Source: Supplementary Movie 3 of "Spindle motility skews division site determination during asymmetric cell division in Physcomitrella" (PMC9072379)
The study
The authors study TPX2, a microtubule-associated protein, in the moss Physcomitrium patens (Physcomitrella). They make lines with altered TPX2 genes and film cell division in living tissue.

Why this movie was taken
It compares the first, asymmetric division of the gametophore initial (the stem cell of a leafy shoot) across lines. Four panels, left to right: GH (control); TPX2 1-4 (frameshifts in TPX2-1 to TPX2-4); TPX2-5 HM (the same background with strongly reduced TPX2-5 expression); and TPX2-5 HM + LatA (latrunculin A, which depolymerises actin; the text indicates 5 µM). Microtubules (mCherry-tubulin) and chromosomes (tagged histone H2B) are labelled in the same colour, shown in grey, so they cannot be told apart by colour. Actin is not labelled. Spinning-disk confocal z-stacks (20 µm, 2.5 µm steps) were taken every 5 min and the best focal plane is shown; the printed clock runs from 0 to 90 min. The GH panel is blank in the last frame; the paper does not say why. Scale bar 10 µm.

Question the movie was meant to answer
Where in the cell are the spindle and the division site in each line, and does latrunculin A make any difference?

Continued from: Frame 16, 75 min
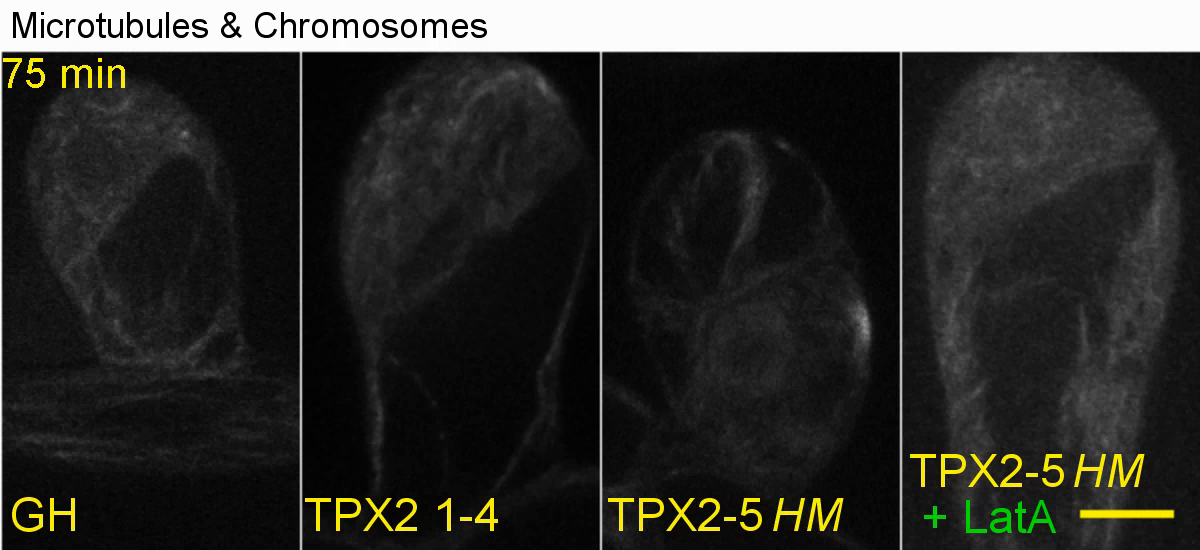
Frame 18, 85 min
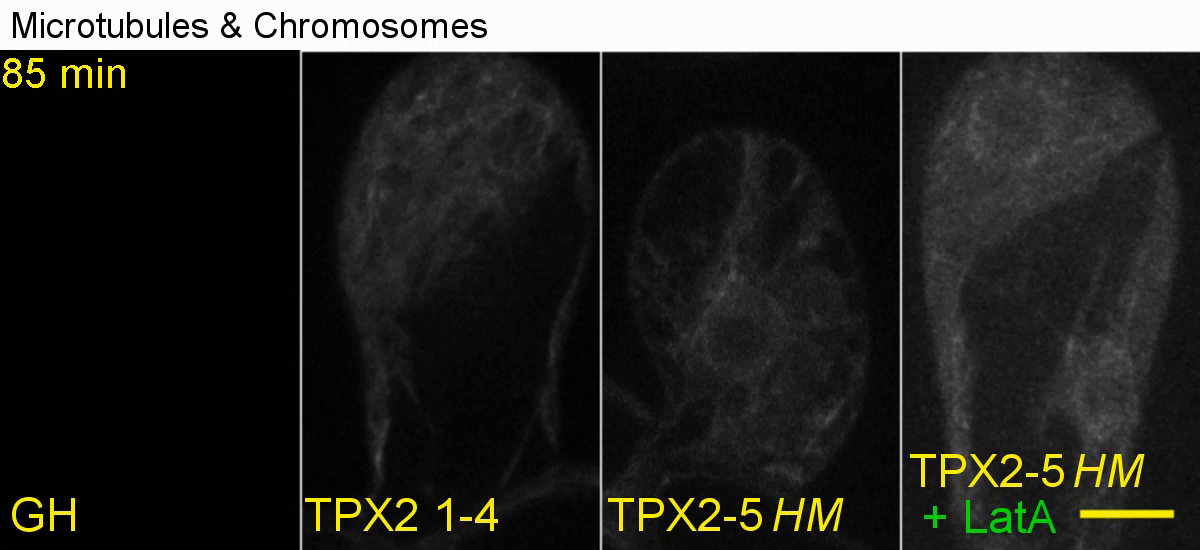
The TPX2-5 HM cell finishes cytokinesis in this interval. Its last phragmoplast margin, on the basal flank, is weaker at 80 min and gone by 85, about 25 min after the LatA margins had largely disassembled. Tubulin returns to interphase arrays: a finer mesh surrounds the visible nucleus, and a strand runs from it to the apex through the probably vacuolar space. That nucleus moves only about 1 µm and stays in the basal half, so the inverted layout outlasts the phragmoplast. The new wall is still not distinct, so the oblique basal division remains inferred from the margins.

TPX2 1-4 loses its remaining apical margin by 80 min, then fills its apical daughter with a coarser microtubule network. The LatA cell keeps its sharp oblique boundary, with a faint round outline, probably the nucleus, in the apical daughter. GH shows microtubules lining its boundary at 80 min; its blank panel at 85 says nothing about the cell. The division sites are therefore settled: apical except in untreated HM.

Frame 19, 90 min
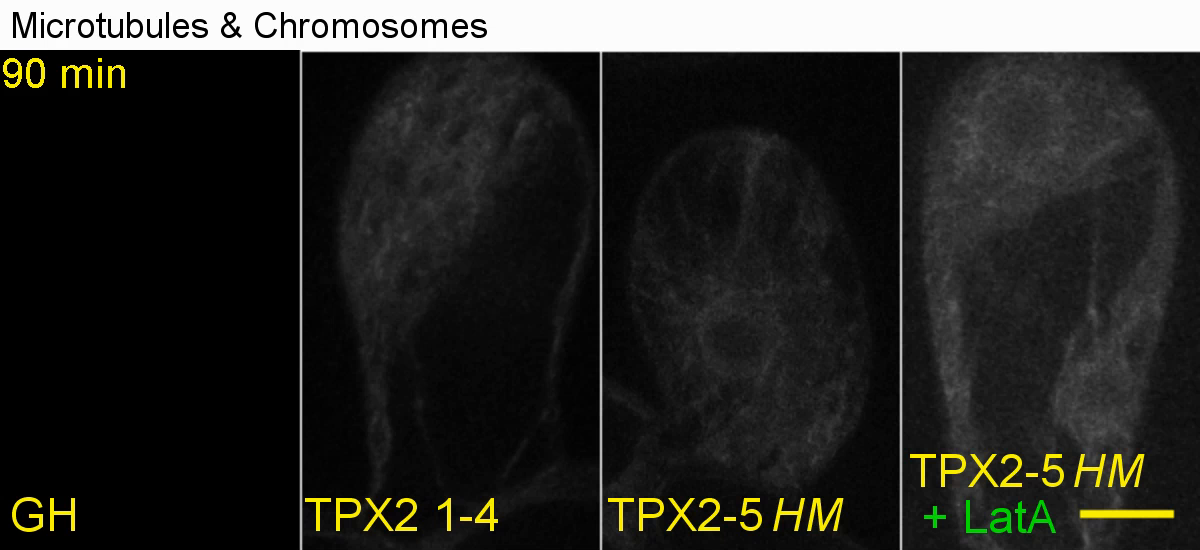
The cells make no new division-related move; they are settling into interphase on either side of sites already fixed. In the LatA cell, the round tubulin-poor outline in the apical daughter is now clearer, supporting its identification as the nucleus. The oblique boundary persists. Below it, dense cytoplasm, which probably holds the basal nucleus, sits against one flank with a thin strand running up toward the boundary, so such strands can exist despite the drug.

In TPX2-5 HM, microtubules rim the visible nucleus more distinctly, and it stays in the basal half, moving less than 1 µm. The strand toward the apex dims near the nucleus, while a fine mesh spreads around it. No wall is distinct, so the division plane remains inferred. TPX2 1-4 keeps its apical network, and GH is blank.

Together, these cells suggest that TPX2 helps hold the spindle apically against an actin-dependent basal pull. One cell per condition cannot establish this, and actin itself was not seen.

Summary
Each gametophore initial builds a spindle without centrosomes, then a phragmoplast that lays the new wall, so spindle position can set the division site. All four cells entered mitosis at 10–15 min. GH assembled the most extensive early array, while TPX2 1-4 and TPX2-5 HM first showed few microtubules around bright chromosomes; no chromosomes stand out in GH, so this comparison is uneven. All became bipolar by 25 min. The HM spindle moved about 5 µm basally at 20–25 min and kept descending until about 35 min, still in metaphase, ending about 8–9 µm below its starting nucleus. By 40 min it lay at the cell base, in late anaphase or an early phragmoplast. The other three left metaphase by 30 min and kept apical sites. Phragmoplasts widened and cleared centrally at about 40 min in GH, 40–45 in LatA, 50 in TPX2 1-4 and 60 in HM. Tilted apical boundaries then appeared in GH, TPX2 1-4 and LatA, and interphase microtubules returned. In HM no wall was distinct, but the phragmoplast margins predict an oblique basal one. In the LatA cell the probable basal nucleus moved about 10 µm toward the cell base at 55–70 min.

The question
Partly answered. The positions are clear: spindle and division site are apical in GH and TPX2 1-4 and basal in TPX2-5 HM (25, 40 and 60 min). With LatA, the plate at 25 min lies within about 2 µm of the starting nucleus, and division is apical (40, 60 and 90 min). LatA therefore makes a visible difference, as expected if actin supports the basal movement and TPX2 opposes it. A review reports the same rescue, and that actin disruption in normal buds does not significantly disturb spindle position [PMC7961494]. The movie alone cannot prove this: it shows one cell per condition, actin is unlabelled, and no GH + LatA cell is included. The LatA cell also began with a more apical nucleus and had a shorter visible metaphase, leaving less time to travel.

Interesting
First, the HM fibres swung by about 40° at 35–40 min, giving a predicted wall tilt of about 50°, close to GH and TPX2 1-4. The LatA fibres also tilted, by roughly 15° at 25–30 min, at an apical site. The cell base is therefore not needed for such a turn; a shared cue may set the oblique plane after metaphase even when spindle position fails. Confidence is moderate, because sister chromosomes were not resolved and these are single sections. Separate colours for histone and tubulin, with faster 3D imaging, would test it.

Second, HM held a chromosome plate from 25 to 35 min, the LatA cell only at 20–25 min. Slow attachment in the displaced spindle might prolong checkpoint signalling, but cell variation is equally possible; confidence is low. Timing many cells with a checkpoint marker such as Mad2, with and without LatA, would test this.

Third, HM ended with its visible nucleus in dense basal cytoplasm and probably vacuolar space at the apex (75–90 min). Spindle displacement may rearrange the cytoplasm and could alter daughter fate. Confidence is fairly high for the layout and low for fate. Vacuole, wall and fate markers with longer imaging would test it. By contrast, the LatA basal nucleus still moved basally after division, so nuclear and spindle transport may use different machinery.

